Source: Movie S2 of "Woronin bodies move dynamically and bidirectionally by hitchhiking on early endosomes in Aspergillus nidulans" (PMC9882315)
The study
The authors use live imaging of the filamentous fungus A. nidulans to ask how Woronin bodies, peroxisome-derived organelles that can plug septal pores, are distributed and transported. They test the role of PxdA, an early-endosome protein already linked to peroxisome transport.

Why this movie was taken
It shows a hyphal tip of a strain lacking the pxdA gene (pxdAΔ), as a companion to a wild-type movie. The genotype is not printed in the frames, so the match to Movie S2 is likely but not certain. Four stacked panels show the same field: transmitted light, Woronin bodies (SspA-mGFP5), peroxisomes (mCherry-PTS1), and the merge, with Woronin bodies green and peroxisomes magenta. Single-channel panels are in grey. Spinning disk confocal, one focal plane, both colours imaged simultaneously every 300 ms; the printed clock runs from 0.0 to 22.8 s. Scale bar 10 µm.

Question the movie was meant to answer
Where are Woronin bodies and peroxisomes in a hyphal tip without PxdA, and do they move, and if so how?

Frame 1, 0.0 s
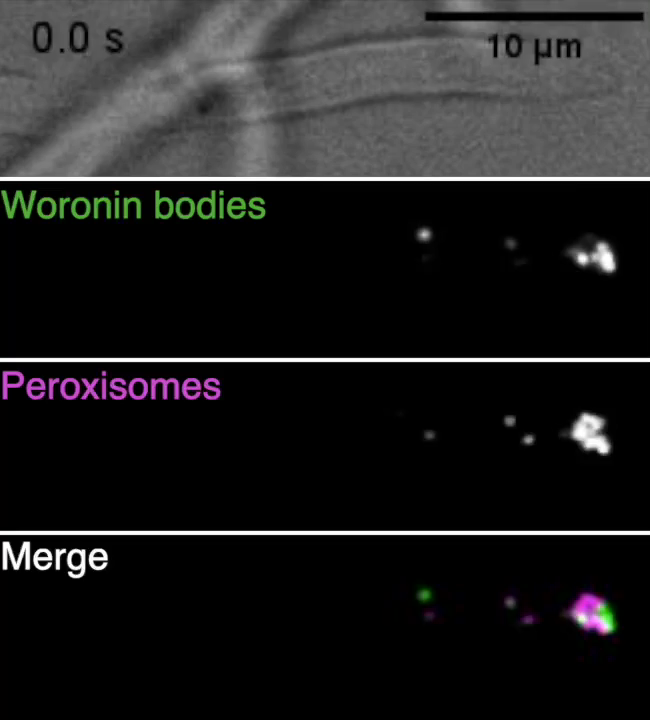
The system is the growing end of an *A. nidulans* hypha, where organelles are carried along microtubules. Peroxisomes are metabolic compartments. Woronin bodies derive from them, carry a dense protein core, and can plug a septal pore when a neighbouring compartment is injured. In earlier work, kinesin-3 and dynein drove early endosomes back and forth, and peroxisomes travelled by hitchhiking on them through PxdA. This strain probably lacks PxdA, so the experiment asks whether Woronin bodies need the same link, where both organelles settle without it, and whether any movement remains.

At the start, both organelles are concentrated at the apical end. SspA-mGFP5 and mCherry-PTS1 label a shared, roughly 2 µm cluster, with only four clear isolated organelles up to about 7 µm behind its rear edge and almost none further back in this focal plane. The two populations only partly overlap: Woronin bodies lie mainly on the apical side of the cluster, next to peroxisomes rather than replacing them. Behind it, the most basal organelle carries SspA without detectable PTS1, one carries both markers, and two carry mainly PTS1, consistent with Woronin bodies at different stages of separation from peroxisomes.

Such crowding would fit failed retrieval from the tip, perhaps with another process still delivering organelles there, but one frame cannot show whether anything moves.

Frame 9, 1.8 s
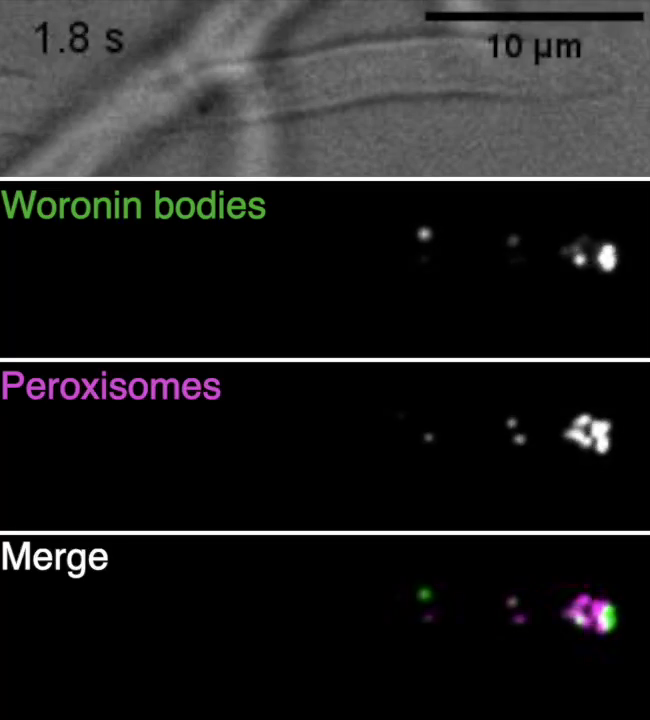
Both organelles stay at the tip, and the cluster rearranges internally without dispersing. The most apical Woronin bodies draw into a compact group, while a bright SspA body behind them shifts slightly toward the base, so the gap between them widens by about 0.3 µm. The peroxisome mass loosens over the same 1.8 s, with gaps opening and its rear edge spreading about 0.3 µm. These organelles are therefore neither fused nor rigidly locked together, yet something still keeps them near the apex.

Behind the cluster, one peroxisome creeps about 0.4 µm toward the base, while its neighbour and the isolated Woronin body barely move. That step is small enough for diffusion or cytoplasmic jostling, though slow pulling is possible. In earlier work, motor-driven early endosomes in this fungus covered several micrometres in such a time. No organelle makes such a run here, which fits lost hitchhiking, but the interval is too short to exclude rare runs.

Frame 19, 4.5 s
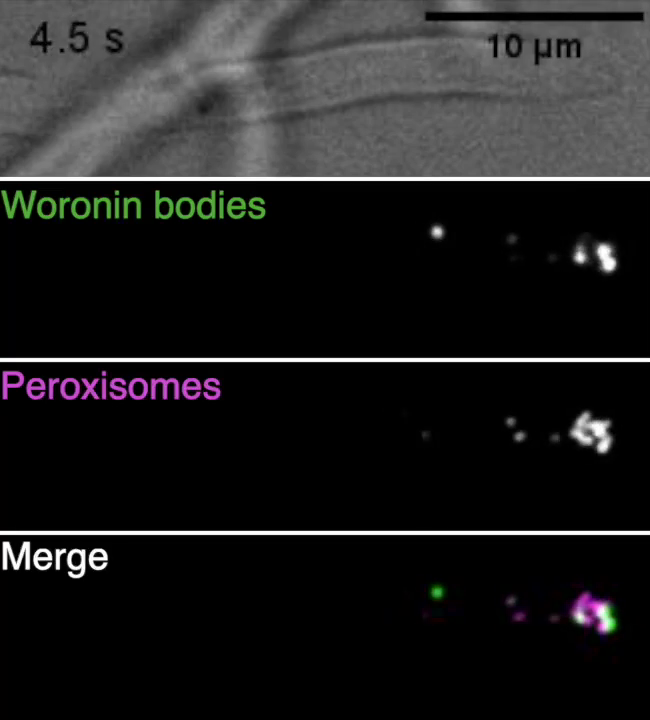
Without PxdA the organelles are not completely immobile: the isolated Woronin body behind the cluster now takes a short step toward the tip. It creeps about 0.2 µm over the first 2 s, then advances about 0.4 µm in the last 0.6 s. The dim peroxisome beside it does not follow and ends slightly closer to the base, so bulk cytoplasmic flow or stage drift is unlikely to explain the step. A brief motor pull is possible, but one step this small could also be diffusion.

At the tip, both populations keep reshuffling without leaving. The apical SspA mass resolves into two touching bodies, so it holds at least two Woronin bodies, and the peroxisomes open around a central gap. A faint organelle carrying both markers now sits just under 1 µm behind the cluster. It probably loosened from the rear edge, though it may have entered the focal plane. No organelle makes a sustained run, so retention at the apex still dominates.

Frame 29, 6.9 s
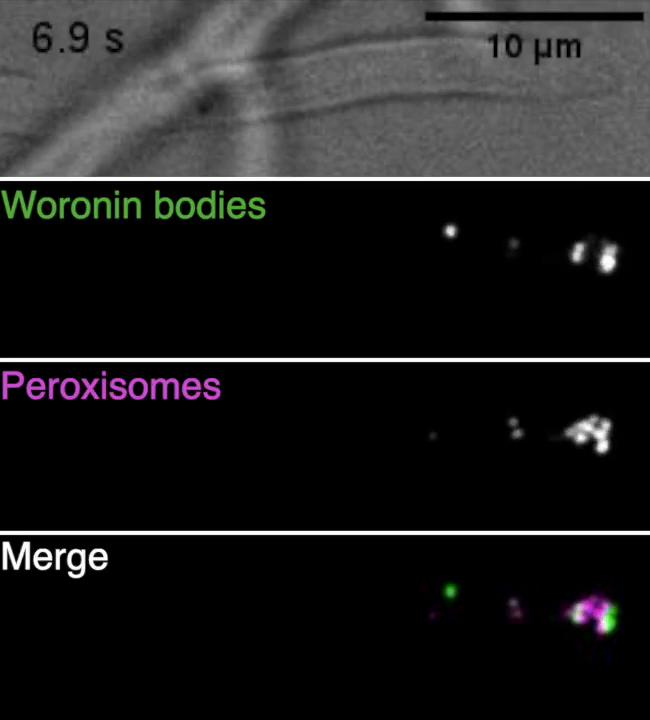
Directed-looking movement becomes more plausible for the isolated Woronin body, although it still makes no long run. It drifts back slightly until about 6 s, then advances roughly 0.7 µm toward the tip in under a second. That speed is within the range of motor transport, so a brief motor pull that does not need PxdA is possible. However, the dim peroxisome nearby also moves about 0.3 µm tipward at the end, which weakens my earlier argument against flow: local cytoplasmic movement could contribute. The two organelles ahead of them only draw slightly closer together, so the whole cytoplasm is not sliding forward.

At the apex, reshuffling continues without escape. The rear SspA body resolves into two neighbouring spots, suggesting at least two Woronin bodies there, while peroxisomes close their central gap and taper rearward. The faint organelle behind them is reduced to a streak near this rear edge; it may be rejoining the cluster or leaving focus.

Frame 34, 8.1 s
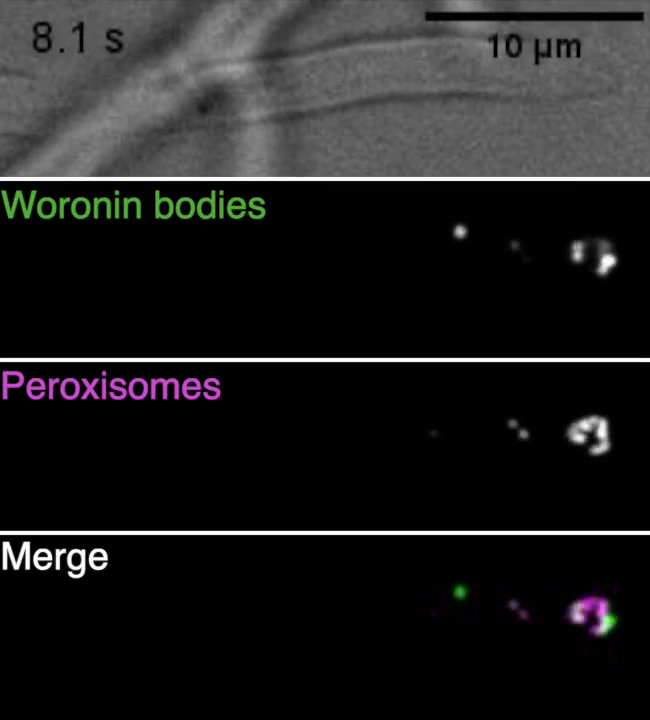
The isolated Woronin body completes a short tipward run and then pauses. After the 0.7 µm advance in the previous interval, it gains another 0.4 µm in about 0.6 s and then barely moves for the next 0.6 s. The dim peroxisome nearby shifts only about 0.1 µm, so local flow now looks less likely than at 6.9 s. A brief pull by a motor such as kinesin, independent of PxdA, fits better, though microtubules are not labelled and diffusion is not excluded. SspA signal dominates this body, with no matching PTS1 signal, so it probably moves without an attached peroxisome.

Farther forward, the paired organelles separate as one shifts about 0.25 µm tipward. At the apex, peroxisomes withdraw their rear taper and reopen the central gap, now a horseshoe, while SspA bodies rearrange around it. The faint streak disappears, but whether that organelle rejoined the cluster or left focus remains unresolved. Nothing visibly escapes toward the base.

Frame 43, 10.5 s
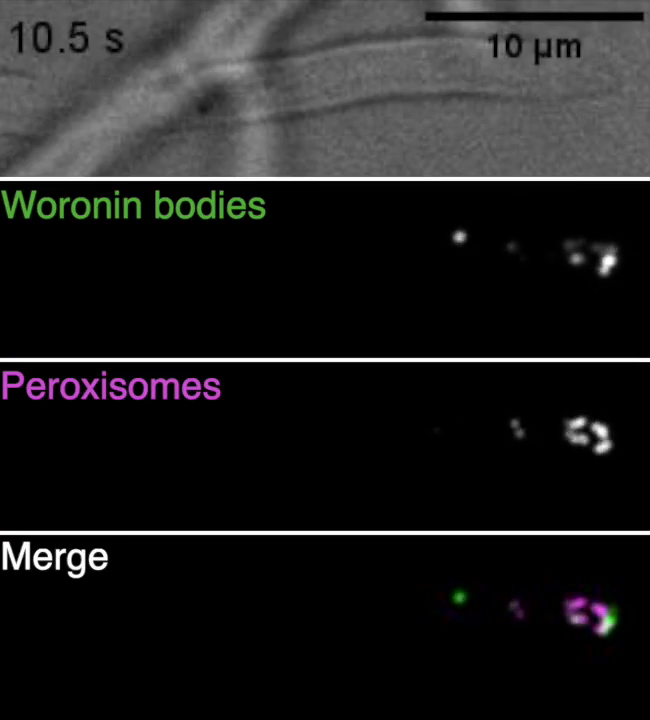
The isolated Woronin body reverses here, which weakens my reading at 8.1 s that its tipward run had ended in a pause. It advances another 0.4 µm by 9.0 s, then slips back about the same distance over 1.5 s, ending slightly to one side of where it began. It keeps the ground gained earlier, so a brief motor pull followed by release remains possible, but opposing motors or confined diffusion would also explain the return. The dim peroxisome behind it does not retreat in step, which argues against shared flow.

The paired organelles draw together until their PTS1 signals blur into one bar from 9.3 to 9.9 s, then resolve again, so they probably only touched rather than fused.

At the apex, the peroxisome horseshoe opens into several short bodies, a rear group and an apical arc. SspA likewise stays brightest on the apical side, with a second body at the rear. The cluster loosens, yet no organelle leaves it for the base.

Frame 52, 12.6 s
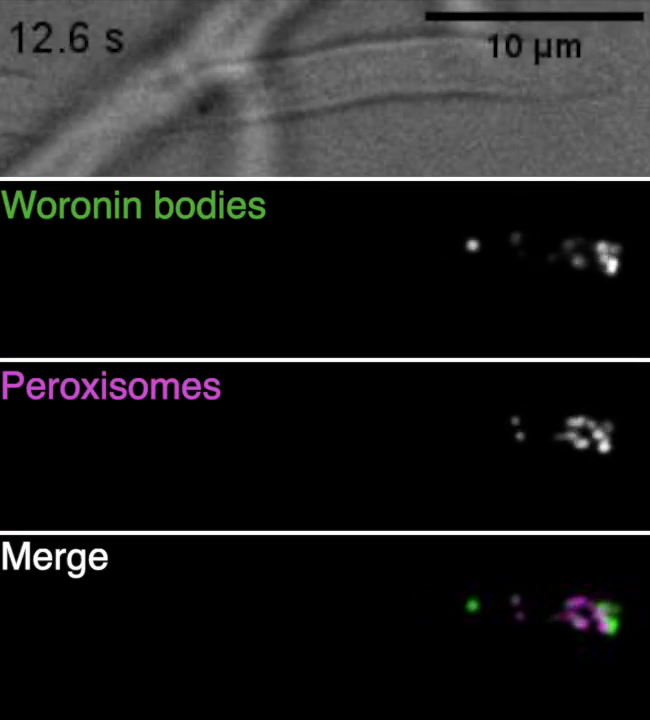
The isolated Woronin body heads tipward again, so its earlier retreat was temporary. It stays put until 10.8 s, advances about 0.7 µm over the next 1.2 s without a visible reversal while crossing toward the hyphal midline, then stalls. Repeated starts and stops with net tipward progress fit intermittent motor pulling better than confined diffusion, though neither microtubules nor motors are labelled. Flow explains it poorly: the dim peroxisome behind shifts only about 0.2 µm by 12.0 s, before fading to the detection limit, and the dual-marked organelle ahead moves sideways in the opposite direction, away from its peroxisome partner. The widening gap in that pair supports brief contact rather than fusion.

At the apex, the two populations sort further apart along the hypha. SspA resolves into at least three apical bodies, although the newly distinct one may partly have moved into focus, and the brightest now stands almost clear of PTS1 signal, ahead of the peroxisomes. The peroxisomes close into a ring, then break into smaller spots. A faint extension carrying both markers reaches about 0.6 µm rearward; it may be the organelle lost earlier, but nothing makes a sustained run toward the base.

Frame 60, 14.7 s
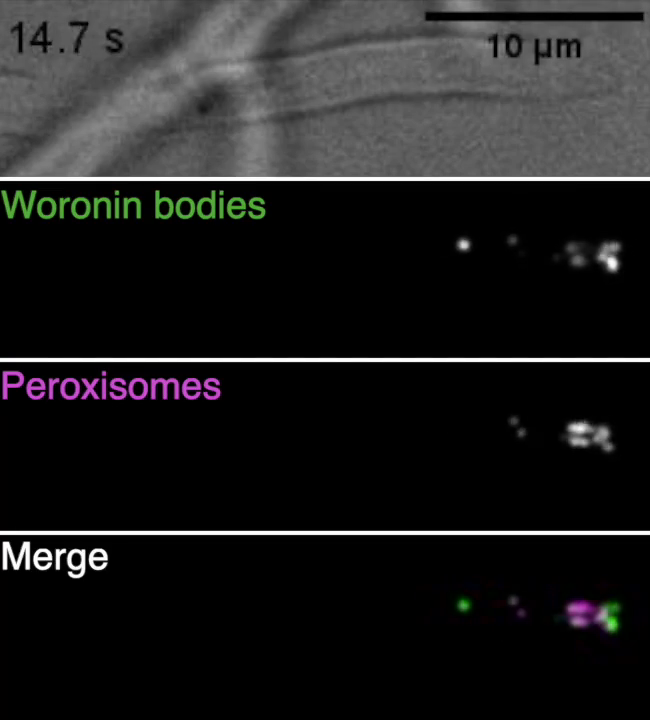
The isolated Woronin body gives back about 0.4 µm toward the base, so its tipward advance is again only partly kept. It barely moves until 12.9 s, slips about 0.25 µm by 13.5 s, then creeps more slowly. This decaying retreat looks more like release and relaxation, or diffusion, than a sustained dynein-driven run, although a weak opposing pull is possible. The second reversal also weakens my 12.6 s preference for motor pulling over confined diffusion. The paired organelles ahead do not share the slip: the PTS1-only member moves slightly closer to its dual-marked partner and the two stay distinct.

At the apex, the peroxisome ring collapses into two parallel short bars with smaller bodies on their apical side. The PTS1 part of the rearward extension shortens and nearly disappears, but a small SspA body persists there, drifting only 0.1-0.2 µm tipward. That Woronin body therefore neither escapes nor fully rejoins the cluster; its peroxisome partner probably moved into the cluster, left focus or bleached. SspA keeps its brightest bodies at the apical side and dimmer ones among the rear peroxisomes, so the partial separation of the two populations persists through this reshuffling.

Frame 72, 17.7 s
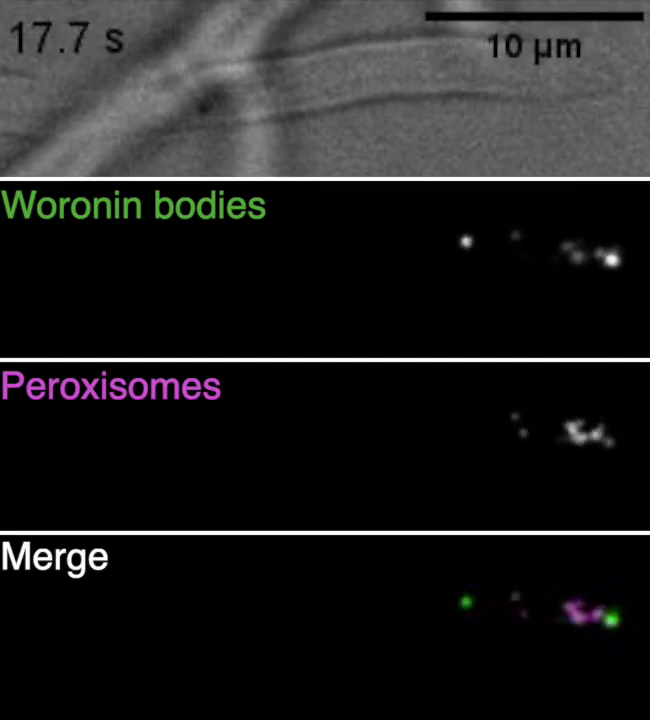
The isolated Woronin body stops retreating and makes no new tipward advance. It shifts about 0.25 µm sideways, mostly between 15.0 and 16.2 s, and only 0.1-0.2 µm tipward over the full 3 s. This quiet spell counts against a sustained dynein-driven run behind the earlier slip. Tethering or slow diffusion in crowded cytoplasm would fit, with motor pulls, if any, being brief and rare. The paired organelles ahead draw together until about 16.2 s, then separate to roughly 0.85 µm without fusing, as both members move apart.

At the apex, the two peroxisome bars slip past each other, converge by 16.2 s and open into a zigzag chain. The apical SspA bodies condense into one bright body with a dimmer neighbour on its basal side; the missing flank body may now overlap the bright one or lie out of focus. A small PTS1 spot overlaps this bright body, so it may still be attached to a peroxisome. The small SspA body behind the rear edge fades out by about 16.5 s and is only faintly back at the end, so it probably slipped into the cluster or out of focus. No organelle runs toward the base, so apical retention holds.

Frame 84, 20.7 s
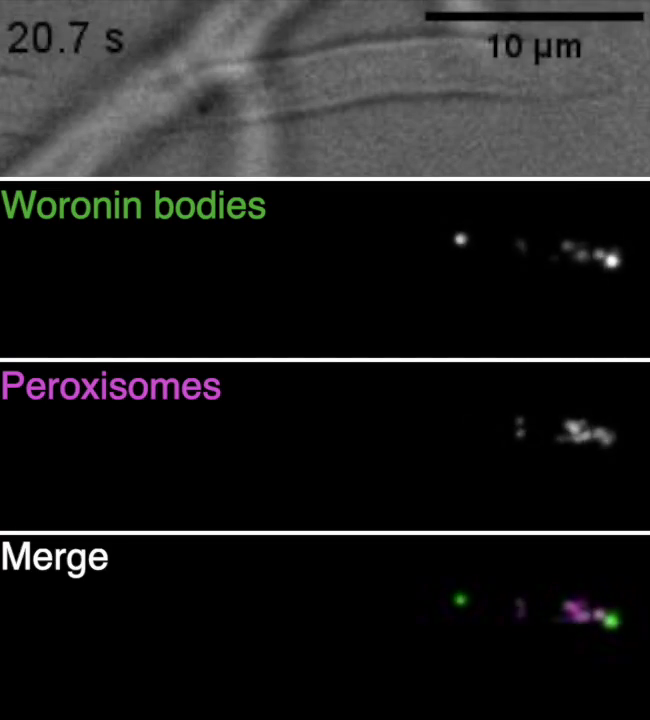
The isolated Woronin body resumes a slow retreat, which fits a loosely held organelle better than a motor-driven run. It stays put until about 18.6 s, then creeps roughly 0.3 µm toward the base over the next 2 s, with no fast step. Dynein usually moves cargo far faster, so diffusion or slow cytoplasmic drift is likelier. The paired organelles ahead do not share this drift: they close to about 0.5 µm, still as two PTS1 spots. The SspA signal there weakens and stretches between them, so the member I called PTS1-only may also carry a little SspA.

At the apex, the bright SspA body stretches into an oblique chain at 18.6-19.2 s, then compacts again, supporting my suggestion that it held overlapping Woronin bodies. The peroxisomes part into a rear mass and an apical group, then touch again by 20.7 s. A faint dual-marked extension remains at the rear edge without leaving. Both populations thus stay mobile but apical, as expected if retrieval without PxdA is lost.

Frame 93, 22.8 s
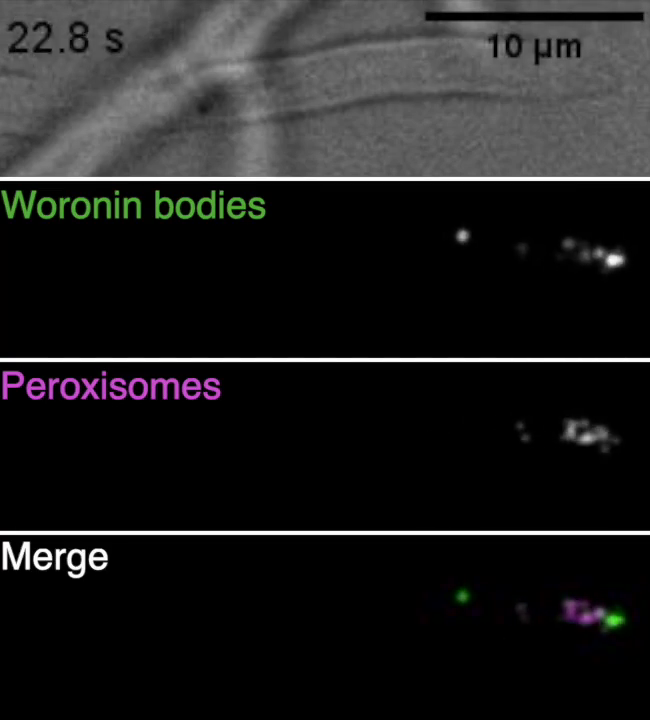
The system ends as it began: both populations reshuffle at the apex, and no organelle makes a sustained run. The isolated Woronin body stops its slow retreat and hardly moves, except for a step of 0.1-0.2 µm in the last 0.3 s, too small to call transport. Its neighbours stay distinct after their PTS1 signals blur into a bar at 21.0 s, another sign of contact without fusion.

At the apex, peroxisomes rearrange into a loose ring by about 22 s, which then starts to open. Their rear extension draws back 0.2-0.3 µm, while the small SspA body there stays just behind the rear edge, so neither escapes. The bright SspA body lengthens and changes orientation, again consistent with several overlapping Woronin bodies. It now caps the apical end of the cluster, with the SspA signal centred about 0.75 µm ahead of PTS1, compared with about 0.3 µm at the start.

Taken together, Woronin bodies and peroxisomes accumulate apically with only short, partly reversible movements, as expected if PxdA-dependent retrieval is missing. The isolated body's net gain, about 1.8 µm, leaves occasional PxdA-independent pulling possible. One hypha, one plane and 23 s cannot exclude rare runs, and PxdA's role depends on the wild-type comparison.

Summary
Near the tip of this hypha, Woronin bodies and the peroxisomes they derive from share one crowded apical cluster. In earlier work, peroxisomes reached the rest of the hypha by riding motor-driven early endosomes through PxdA. This strain probably lacks PxdA, so the crowding fits lost retrieval from the tip.

The cluster persists from 0.0 to 22.8 s while its members rearrange. Peroxisomes form a horseshoe by 8.1 s, short separate bodies by 10.5 s, a zigzag chain at 17.7 s and a loose ring near 22 s. SspA stays brightest on the apical side, several bodies resolve there, and from about 10 to 13 s they move clear of the peroxisomes. Four clear organelles lie behind the cluster at the start. The isolated Woronin body advances in bursts (about 6-9 s and 10.8-12 s), partly slips back, and ends about 1.8 µm nearer the tip. Two neighbours touch and separate without fusing. The fourth, a dim peroxisome, fades faster than its neighbours, so it probably left focus as well as bleaching. No organelle visibly runs from the cluster toward the base.

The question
The movie largely answers where and whether, but not how. Where: both organelles concentrate in the apical 2-3 µm, partly overlapping, with only a few behind them, as 0.0, 10.5 and 22.8 s show. In the wild-type companion, organelles are spread along the hypha and the nearest stay more than 5 µm behind the apex. Whether they move: yes, but locally. Cluster members reshuffle, and the isolated Woronin body advances and partly reverses (compare 0.0, 6.9, 10.5 and 17.7 s). Nothing matches the wild-type run, where one organelle carrying both markers travels about 8 µm baseward in 5 s (roughly 1.6 µm/s) and then returns about 5 µm tipward. How: unresolved. The isolated body's longest burst, 1.3 µm in 1.8 s, is more persistent than its own steps give in random order, so independent random steps explain it poorly. A motor pull, a push from passing traffic or local flow remains possible without labelled motors or tracks. Most wild-type organelles also stay put for 23 s, so the difference in position is stronger evidence than the missing runs. One hypha per strain and one plane cannot exclude rare long runs.

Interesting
1. Woronin bodies sort toward the apex more strongly with time: the distance from the PTS1 centre to the SspA centre grows from about 0.3 to 0.75 µm. They may have a stronger tipward bias or tether than peroxisomes. In *Ustilago maydis*, myosin-5 traffic slowly drives peroxisomes tipward when endosome transport fails [PMC4895713], but the estimated drift, about 0.0004 µm/s, could build such a cluster only over hours, not sort it in seconds. The brightest apical body also creeps about 0.3 µm tipward, close to the 1 µm/min at which *A. nidulans* tips can extend [PMC5880334], so it may follow growth; the transmitted-light panel is effectively one still image and cannot show this. The pattern is clear here; the cause is a guess. Position profiles along many tips, with microtubules or actin depolymerized, would test it.

2. The isolated Woronin body moves fastest tipward (about 0.7 µm in under a second near 6.9 s) and mostly retreats more slowly, without matching PTS1 signal. Brief kinesin or myosin-5 pulls followed by release could explain this. Alternatively, passing endosomes could push it: in *U. maydis*, endosome traffic stirs peroxisomes that are not attached to it [PMC4895713], and that traffic should survive PxdA loss, because PxdA is not needed for endosome distribution [PMC12991151]. Confidence is low to moderate: one organelle. Faster tracking of many bodies in pxdAΔ strains also lacking kinesin-1, kinesin-3 or myosin-5 would help.

3. Peroxisomes repeatedly surround a gap (8.1, 12.6 and about 22 s). They may pack around an unlabelled structure, or the gap may be chance spacing in one plane. Confidence is low. Volumetric imaging with early-endosome, vesicle-supply-centre (Spitzenkörper) or other membrane markers could distinguish these.

